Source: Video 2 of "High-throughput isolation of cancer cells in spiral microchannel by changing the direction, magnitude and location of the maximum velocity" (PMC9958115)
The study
The authors design a PDMS-on-glass spiral microchannel with four loops and one U-turn, and test how suspended particles and cells of different sizes move through it and leave by two outlets. They use rigid standard particles (polydisperse hollow glass, 2-20 µm; monodisperse, 5 and 15.6 µm), human breast cancer cells (MCF-7, MDA-MB-231) and white blood cells, at pumped flow rates of 500-2500 µL/min.

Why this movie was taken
The caption gives only the video number, and the text does not cite it. It is a single-panel view that looks like transmitted-light microscopy, with no label, clock or scale bar in the frames seen. The paper describes online imaging to trace particles and offline imaging of outlet samples on slides to count and size them; which this is, whether particles or cells are shown, the outlet and the flow rate are all unsure. No fluorescent marker is described. Frame interval and scale are not given.
Question the movie was meant to answer (inferred): what sizes of objects are present in the field, how are they distributed, and do they move?

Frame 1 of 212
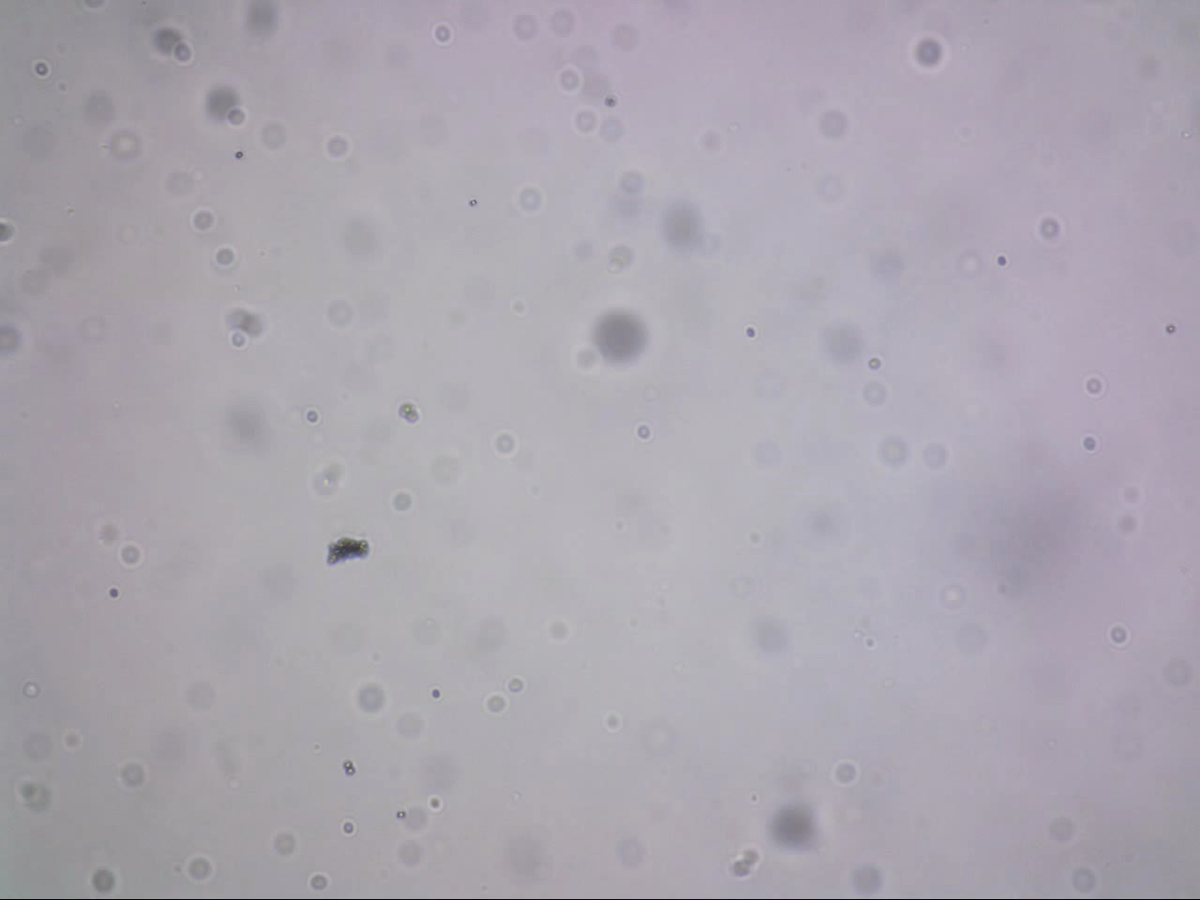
The system is a dilute suspension used to test size sorting in a spiral microchannel. In such channels, inertial lift drives particles or cells toward preferred positions across the stream, while curvature sets up paired Dean vortices that drag them sideways. Lift rises steeply with diameter, so in other spiral devices larger bodies usually focus near the inner wall while smaller ones keep circulating. Tumour cells, often larger than white blood cells, can be separated this way without a label; rigid beads test the principle without cell deformability.

Here the suspended bodies are scattered singly through the depth of the liquid, with no focused band, channel wall or motion streak. That fits a collected sample on a slide better than fast flow in the spiral, though one frame cannot exclude movement. The sharpest bodies are small, round and fairly alike; wider rings and soft shadows are probably out-of-focus bodies, so their apparent diameters cannot be read as true sizes. A few sit in pairs, and one dark, irregular clump, several times wider than the sharp singles, is probably an aggregate or debris. No nucleus or cell border is resolved, so beads and cells cannot be told apart. Later frames should show whether they drift, settle or stay put.

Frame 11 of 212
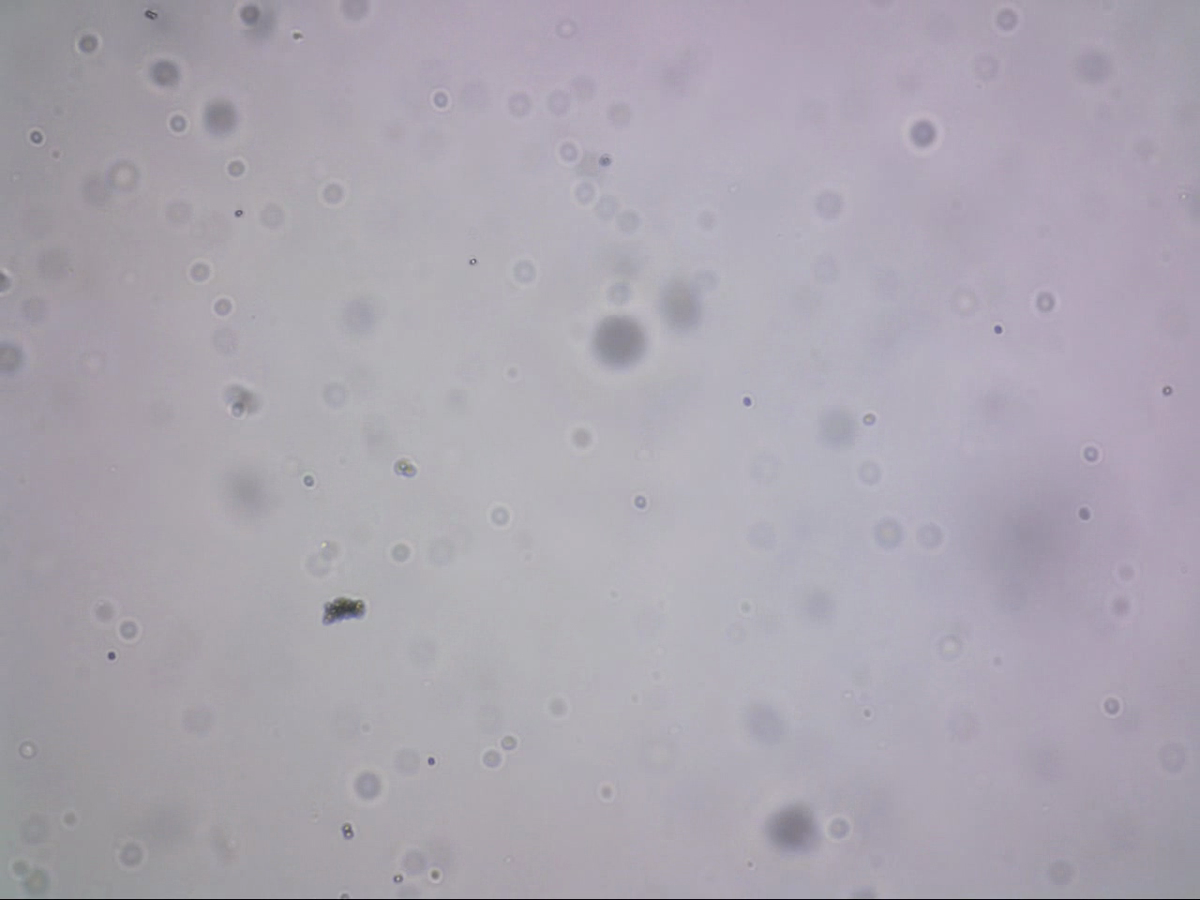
The suspension is being carried slowly by the liquid: nearly all bodies, from sharp singles to the irregular clump, travel together toward the same side of the field, with no crawling or sorting. Their displacements differ. Sharp singles and the clump cover broadly similar distances, while some blurred bodies move farther and others barely advance, so neighbours pass one another. This argues against stage movement alone and suggests shear through the liquid's depth, with slower flow near the surfaces. Residual streaming in a slide sample, perhaps from evaporation or settling of the coverslip, is probable; very slow flow in a chamber is also possible.

The two largest dark blurs and the broad haze hardly move, correcting my reading of all such shadows as suspended bodies. The upper blur creeps downstream by less than a tenth of the sharp bodies' distance, while the lower one and the haze show no clear advance. The upper one is therefore probably a body at or near a surface; the others are stuck there or lie in the optics. The clump stays intact and now looks granular, favouring an aggregate, while a small paired body changes its appearance as it travels, perhaps by tumbling.

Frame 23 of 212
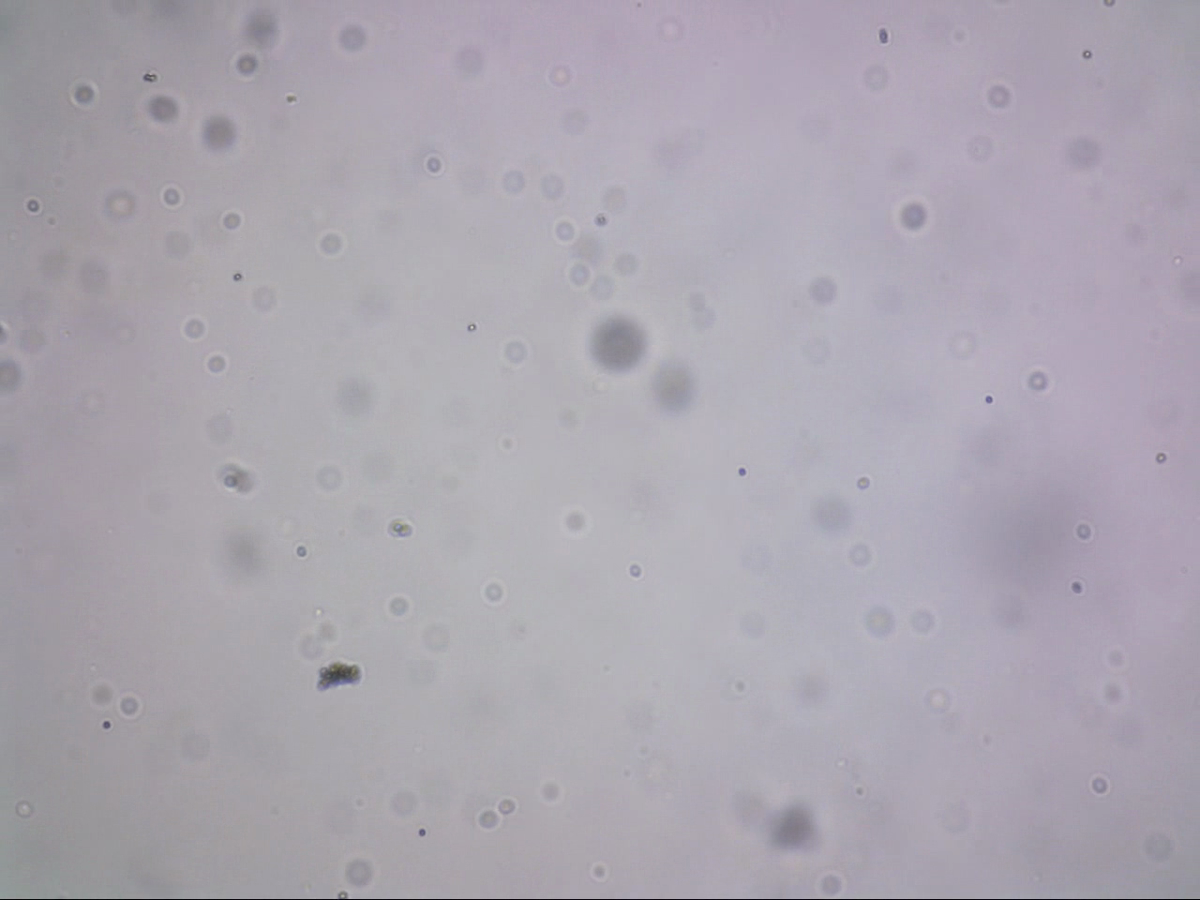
The liquid keeps carrying the suspension one way through the field, and each body's speed seems to follow its depth rather than its size. Sharp singles and the clump cover nearly equal distances, while many out-of-focus rings travel about a quarter farther. Two dark blurred bodies near the upstream edge advance much less, although another of similar apparent size keeps pace with the faster group. That supports shear through the liquid, with slow bodies probably near a surface; defocus still hides true diameters.

The lower of the two largest dark blurs stays fixed, and the upper one still creeps downstream, by only about a twentieth of the sharp bodies' distance. A faint ring drifts into overlap with one and the blur is not swept along, so they probably lie at different depths, not in contact.

New singles and a small elongated body arrive from upstream, still scattered, so no size-focused band forms. The clump travels intact with a lobed edge of rounded subunits, favouring an adherent aggregate, though beads and cells remain indistinguishable.

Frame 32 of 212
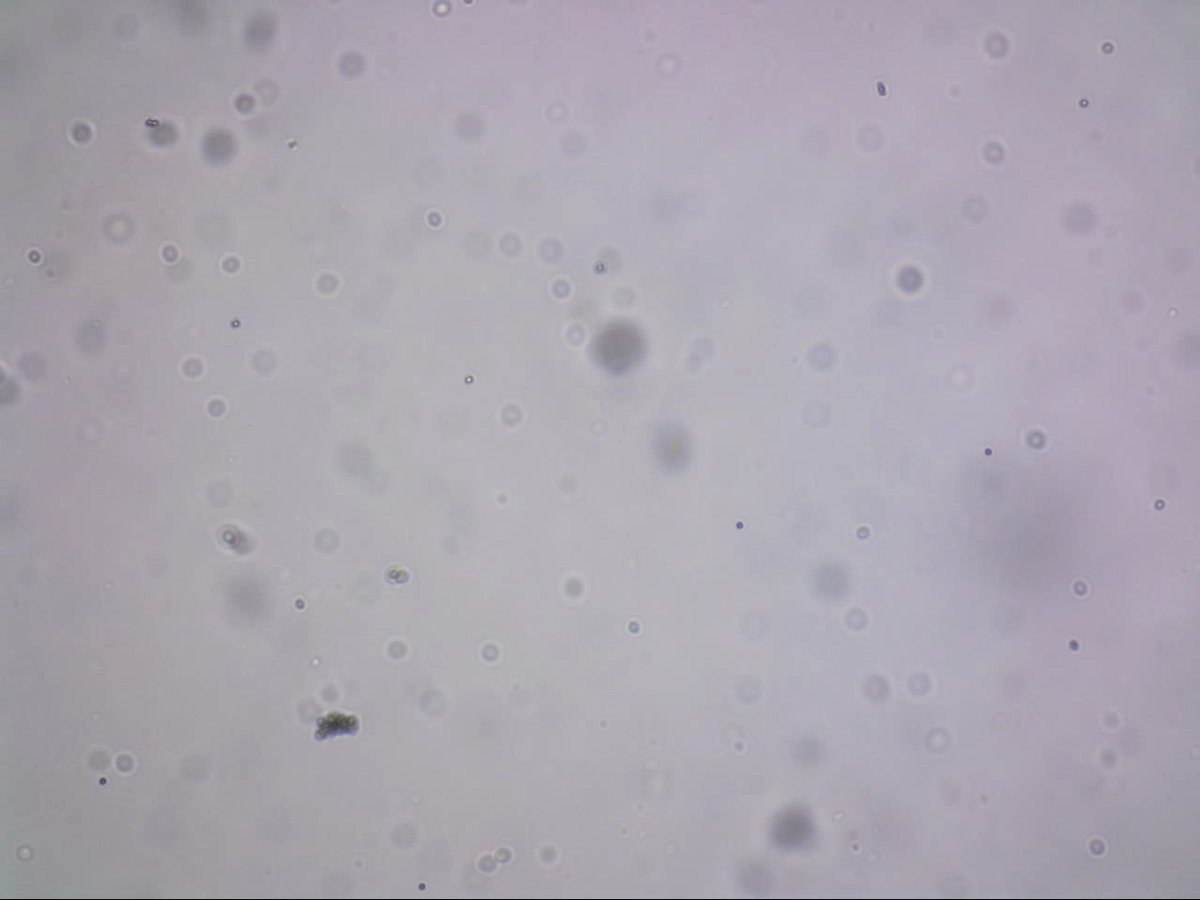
The liquid still carries the suspension at a nearly steady rate, and the spread of speeds now looks like a velocity gradient through its depth. Sharp singles and the clump again cover similar distances. The out-of-focus bodies divide into two sets: some rings and soft blurs travel about a quarter farther than the sharp ones, while others lag, which refines my earlier emphasis on faster rings. They probably lie on opposite sides of the focal plane. Among the upstream dark bodies, stronger blur accompanies slower travel, down to almost none, as expected near a surface where friction holds the liquid still.

A sharp small body comes to overlap one of these slow blurs without pushing it, and the ring beside the lower fixed blur moves away, so these are probably chance overlaps at different depths. The clump and a small doublet keep their rounded subunits together, so this gentle shear does not visibly break them. Size sorting is still not evident.

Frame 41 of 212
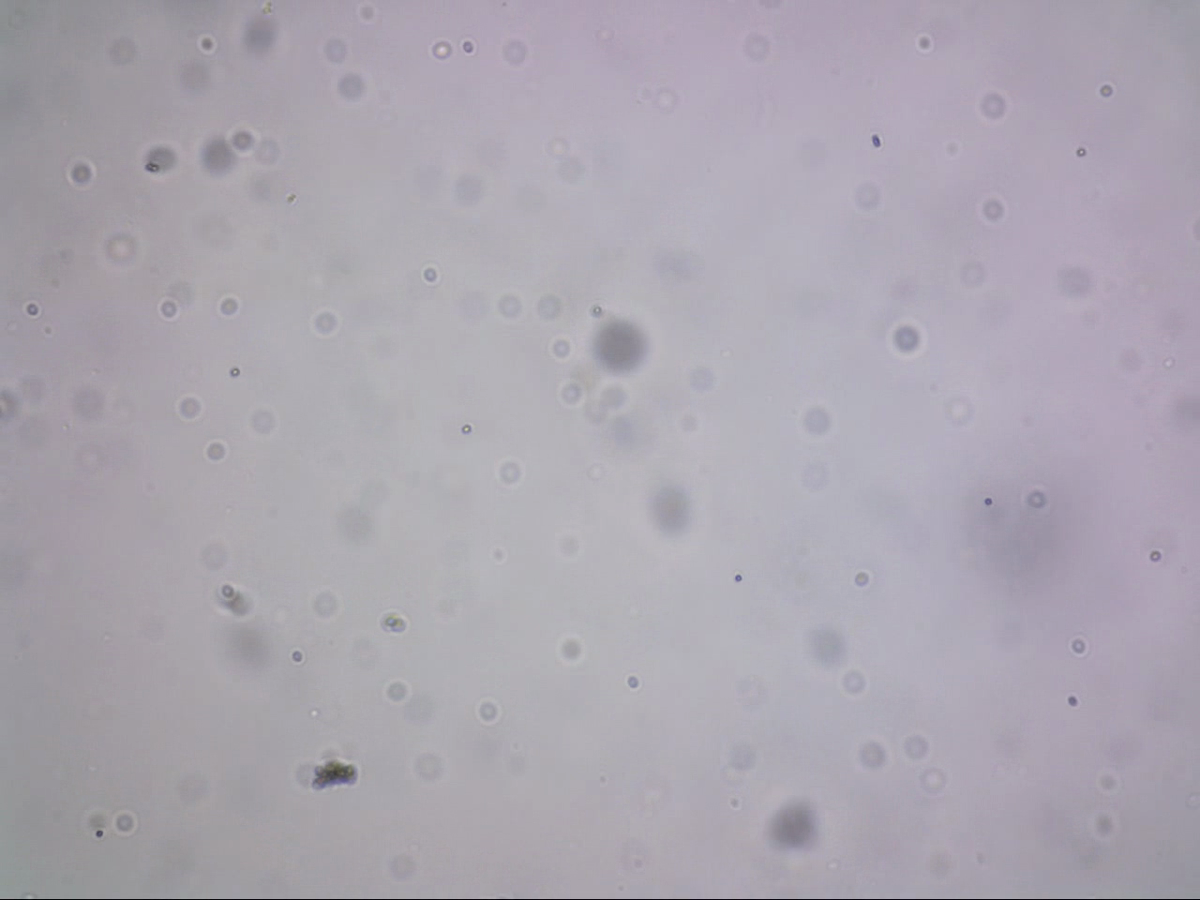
The liquid continues to carry the suspension at an almost even pace, with no sign that the flow is stopping or that the bodies are sedimenting out of focus. The spread of speeds persists: several upstream dark bodies barely advance, some rings lag the sharp singles by about a fifth, and other rings outpace them by a similar margin. The softest fast blurs go only slightly faster than those rings, so the velocity gradient probably flattens deeper in, as it does toward the middle of a confined stream.

The upper of the two large blurs, which crept at first by about a fifth of its own width, has now stopped in spite of the steady flow, so it is probably a body that has lodged on a surface. Soft bodies hidden behind it now emerge downstream, and another drifts onto the lower blur, without either moving, so both probably lie at another depth from their visitors. A sharp single likewise overtakes a slow upstream blur without visibly dragging it.

One tiny body turns from a dot into a short rod as it travels, probably tumbling in the shear, while the clump and doublet stay intact. No size-ordered band appears.

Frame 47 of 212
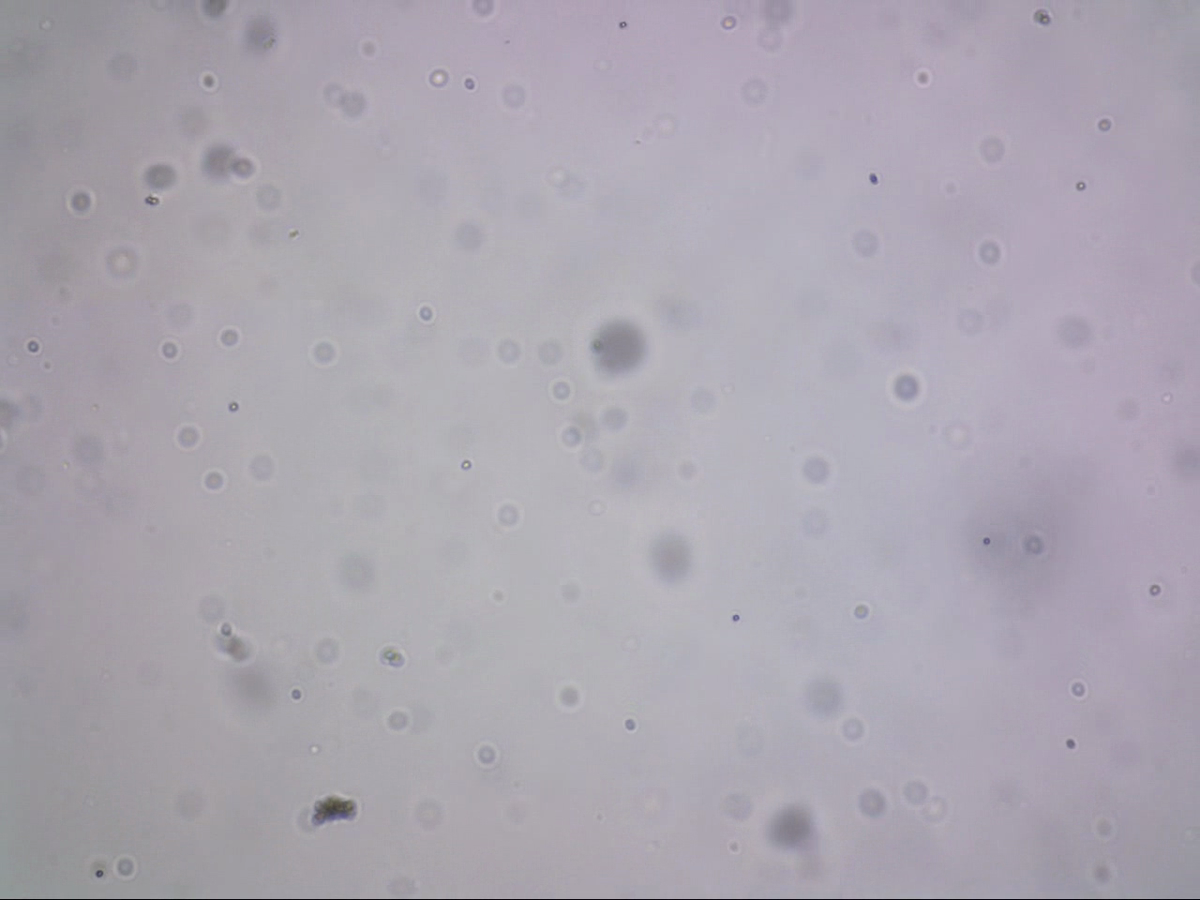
The flow still carries the whole suspension at an even pace, with no visible slowing. Sharp singles, the doublet and the clump cover broadly similar distances, so a multi-body aggregate moves like its single neighbours, as expected when slow flow simply carries everything at one depth. A large soft blur below the upper fixed one goes about a third farther than the clump, while similarly dark bodies near the upstream edge advance half as far or almost not at all. Apparent size therefore still does not set speed.

Bodies at different depths keep separating. A sharp single has left the slow blur it crossed, and a soft body beside the clump slides past it, so that pale fringe is probably not part of the aggregate. Another sharp body moves over the upper fixed blur without displacing it.

The clump's outline changes slightly, perhaps by turning, but no piece visibly detaches. A compact group of a few small bodies arrives from upstream, so the large clump is not the only probable aggregate. Such groups could complicate counting and sizing.

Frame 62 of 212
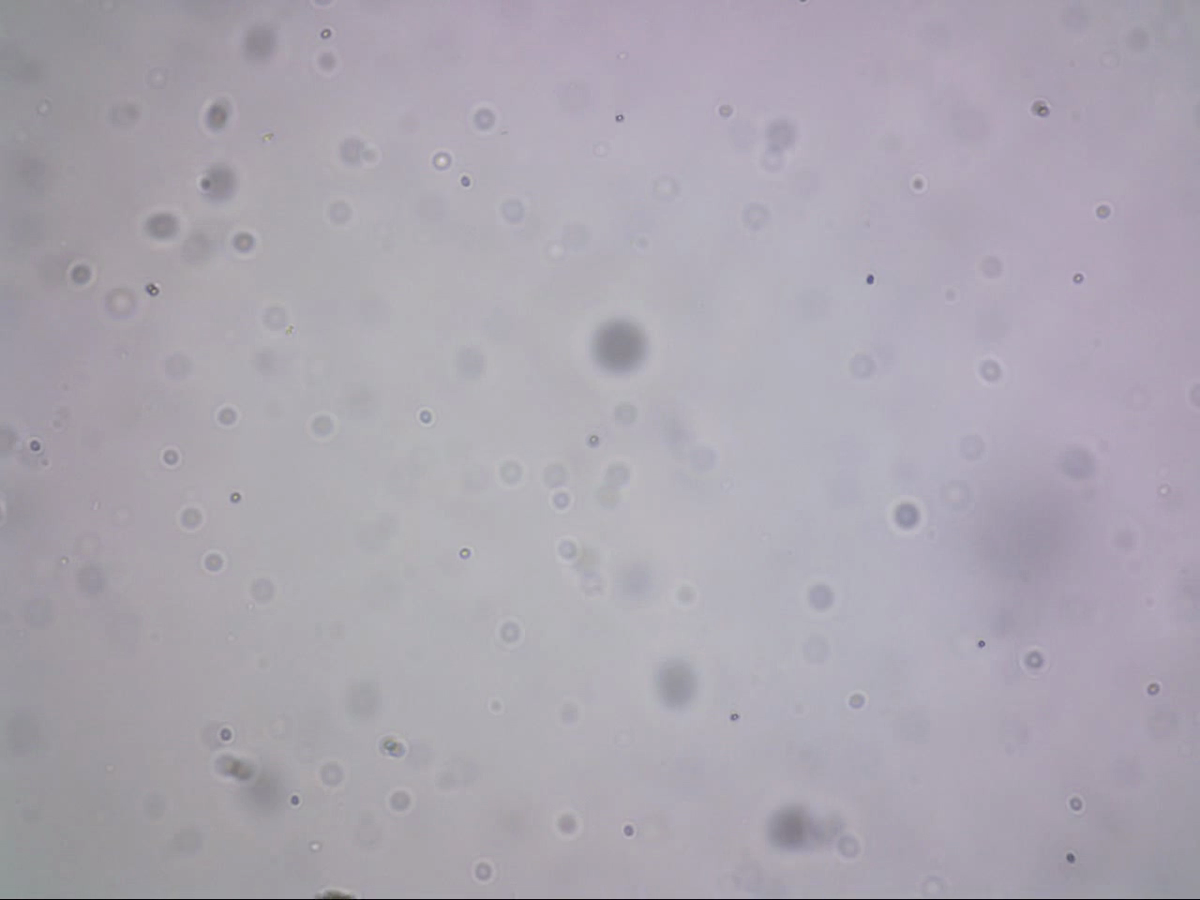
The liquid is still transporting the suspension, and the large aggregate is now leaving the field downstream, nearly intact to the last view. Across the interval it keeps pace with sharp singles and the small doublet, so the loss of this large body reflects carriage by the flow, not break-up or settling.

Layers at different depths keep sliding past one another. A dark elongated body entering from upstream travels about as far as the sharp singles, while the soft blur beside it hardly moves. Near the lower left, a blurred pair outruns the sharp single that seemed attached to it, and the gap between them widens; their contact was therefore probably an overlap. The pair also turns as it moves, consistent with tumbling in shear.

A sharp body emerges from the fixed upper blur, which stays put. The suspension remains scattered, with no size-ordered band. Objects leaving and entering make any count from one view a sample, not a total.

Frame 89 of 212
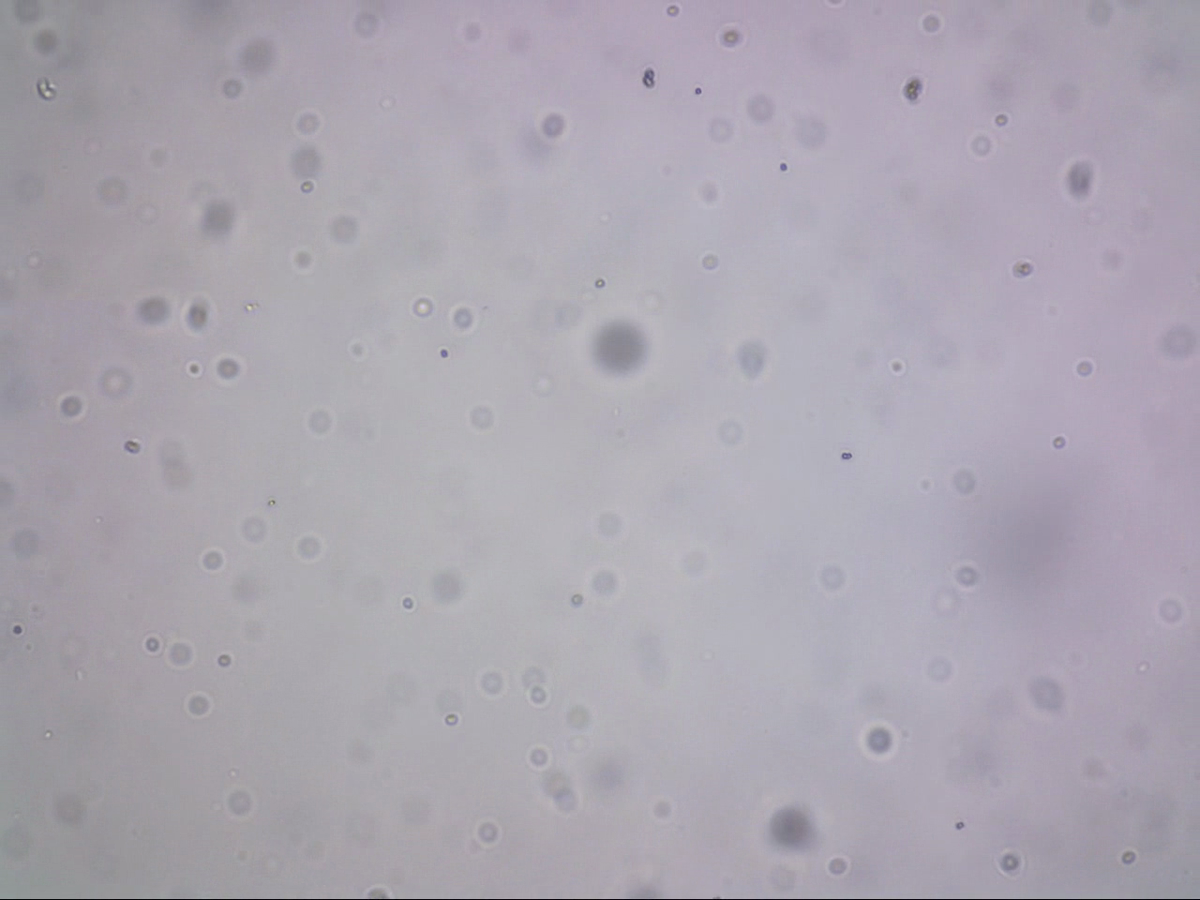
The suspension keeps supplying groups already assembled upstream, while encounters in view produce no lasting attachment that I can see. The large clump is gone, and several dark or lobed bodies have entered, including a compact multi-lobed one and a refractile pair. Adhesion probably happened during collection or preparation; MCF-7 cells carry wild-type E-cadherin, a cell-cell adhesion protein (PMC6875428), but beads can clump too, and identity remains unresolved.

Flow keeps its general heading but slows by nearly a fifth after an early peak, and its course swings about ten degrees to one side, so the force driving the liquid is not perfectly steady. Near the upstream edge, the dark elongated body merges with the almost stationary blur, then emerges beyond it, so that contact was an overlap across depths. A sharp single also passes a soft ring that covers only about two-thirds of its distance, a wider lag than the fifth I gave earlier. A darker ring downstream outruns the sharp bodies by roughly a third.

One dark dot turns into a two-lobed body as it travels, suggesting a doublet tumbling in shear; apparent singles can therefore hide pairs. The suspension still forms no size-ordered band.

